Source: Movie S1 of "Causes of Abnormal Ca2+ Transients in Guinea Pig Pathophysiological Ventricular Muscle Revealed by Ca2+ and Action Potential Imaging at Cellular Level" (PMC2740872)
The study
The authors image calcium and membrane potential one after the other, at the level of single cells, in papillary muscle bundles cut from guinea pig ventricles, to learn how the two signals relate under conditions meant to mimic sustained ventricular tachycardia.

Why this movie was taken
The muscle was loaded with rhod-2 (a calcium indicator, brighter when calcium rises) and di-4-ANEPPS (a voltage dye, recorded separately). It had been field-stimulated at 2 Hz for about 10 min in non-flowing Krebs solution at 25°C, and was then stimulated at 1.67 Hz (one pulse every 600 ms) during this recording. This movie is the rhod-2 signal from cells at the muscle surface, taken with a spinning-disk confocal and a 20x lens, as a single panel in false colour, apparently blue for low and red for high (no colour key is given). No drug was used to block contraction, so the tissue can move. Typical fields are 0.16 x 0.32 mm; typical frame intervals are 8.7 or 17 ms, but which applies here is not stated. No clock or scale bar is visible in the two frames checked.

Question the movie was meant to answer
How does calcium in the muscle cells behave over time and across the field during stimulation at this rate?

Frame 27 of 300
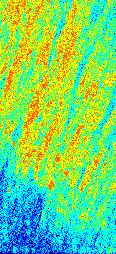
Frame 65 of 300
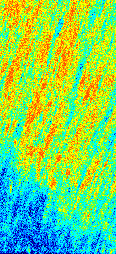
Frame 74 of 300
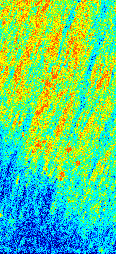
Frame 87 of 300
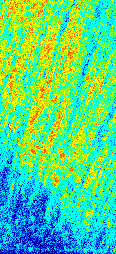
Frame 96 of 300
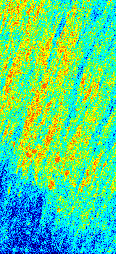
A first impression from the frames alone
Stable, spatially in-phase 2:1 calcium alternans at a slow pacing rate. Seen: strong rhod-2 rises begin near frames 27, 99, 171 and 243. Only small rises occur midway, near 63, 136, 207 and 280, roughly a tenth as large on the display scale. The order never breaks, and no strand visibly alternates in the opposite order. Established: alternans arises when calcium reuptake or recovery of release lags the beat rate, and cold favours it. Inference: with a separate voltage recording at this rate showing an action potential every 36 frames, the alternation lies in calcium cycling rather than in missed capture. Near-extinction of every second release at only 1.67 Hz is an extreme form. Calcium and voltage were not recorded on the same beats, so capture here is inferred.

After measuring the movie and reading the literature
Heart muscle calcium fires every second beat
In this one strip of cooled guinea pig heart muscle, all eight recorded pulses triggered an electrical response, but in the matching calcium movie only every second pulse triggered a full calcium release, in step across the field; the source paper already reports this.

First, what could not be tested: voltage and calcium were not recorded together, the files carry no raw intensities or stimulus marks, and nothing here measures the calcium store. Everything below comes from one field of one muscle.

Each pulse should release calcium and cause a twitch. Here a full release follows only every second pulse. Large rhod-2 rises begin near frames 27, 99, 171 and 243, with a small one about 36 frames (600 ms) after each. The order holds in 4 of 4 pairs, and the large rises are equal within about 2%. The small rise is about 7% of the large on the raw display, and about 23% after correcting the falling baseline; 'a tenth' is fair but loose.

The tissue moves up to 60 pixels, so movement had to be excluded. In the first two frames of the large rises, before most movement, 70 of 70 patches brighten in all four beats, and in 0 of 280 patch-beats is the small step larger. So the field alternates in phase. Against a uniform small rise, 12 of 70 patches show a fall at every small beat without baseline correction.

The interpretation, that calcium cycling fails rather than capture, is supported. Movie S2, from the same field, shows full-height action potentials at 8 of 8 pulses, alternately short and long. Within that movie the short one pairs with the large contraction in 4 of 4, and the long one with only a small shift in 4 of 4. That the weak beat there is the low-calcium beat is inferred from the shared movement pattern. Why release fails (reuptake, load or recovery) is untested.

None of this is new. The source paper describes this movie as calcium once every two stimuli with action potentials on every one, blames EC coupling, says the field was synchronised, and calls it an extreme case of calcium alternans; Figure 2A-c plots it, small step included. The rate is not surprising either: cool atrial cells alternate stably at 1.6-2.5 Hz.

One side point is unreported. After weak-beat pulses the field slides sideways by 9-12 pixels, in 4 of 4 beats in each movie, though the paper says movement came once per two stimuli. Muscle elsewhere may contract on that beat, but recoil, or a weak local twitch with lateral strain, is not excluded. This is a minor lead.

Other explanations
1. Failed capture on alternate beats: about 3%. For: this muscle did so at 2 Hz (Fig 2A-b); S1 and S2 are separate recordings. Against: 8 of 8 action potentials in S2, and a whole-field rise at 4 of 4 weak-beat pulses in S1.
2. Immature action potentials on weak beats: under 2%. For: Fig S2-B, a different muscle, shows a similar calcium trace. Against: here 4 of 4 weak-beat action potentials are of full height and longer.
3. Motion or focus artefact: under 2% for the alternation. For: 60 px movement, one-wavelength dye. Against: 280 of 280 patch-beats rise in the first two frames. Motion does distort the late peak, and makes the size of the small rise uncertain.
4. Display scaling and saturation: alter the size ratio, not the order.

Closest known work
PMC2740872 (opened; source and nearest): same muscle, movie, claim and explanation. Nothing in the finding is left as new.
PMC8144333 (passages opened): intact rabbit heart; SR release alternates before SR load, and SERCA inhibition enlarges alternans. Same kind, mechanism measured; differs in species, fast pacing (about 220 ms) and SR dye.
PMC9855423 (passages opened): isolated rabbit atrial cells, stable calcium alternans at 1.6-2.5 Hz at 20-24 C. Shows that this rate is not unusually slow for cool cells; differs in being atrial and single-cell.
Not opened, search abstracts only: PMC3563653 (model of release refractoriness), PMC3877395 (model of discordant alternans), PMC7264405 and PMC6224482 (motion tracking in contracting hearts).

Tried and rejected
First tracking hit its 50 px limit on large beats; replaced by wider tracking and repeated cycle by cycle in both movies. First colour conversion fitted poorly; replaced by the 13-level order. Baseline-extrapolated small rises per ROI (0.07-0.89) rejected as sizes because the falling limb is curved; see the off-pulse check. An opposite-phase patch was sought: 0 of 70. The claim that the weak-beat shift starts within 1-3 frames and is near-rigid was withdrawn: S2 shows a slower start, and S1 has lateral strain. Tracking fit on S2 is poor at peak contraction in the upper patch (r 0.49-0.56). Searches for out-of-phase mechanical alternans gave no match.

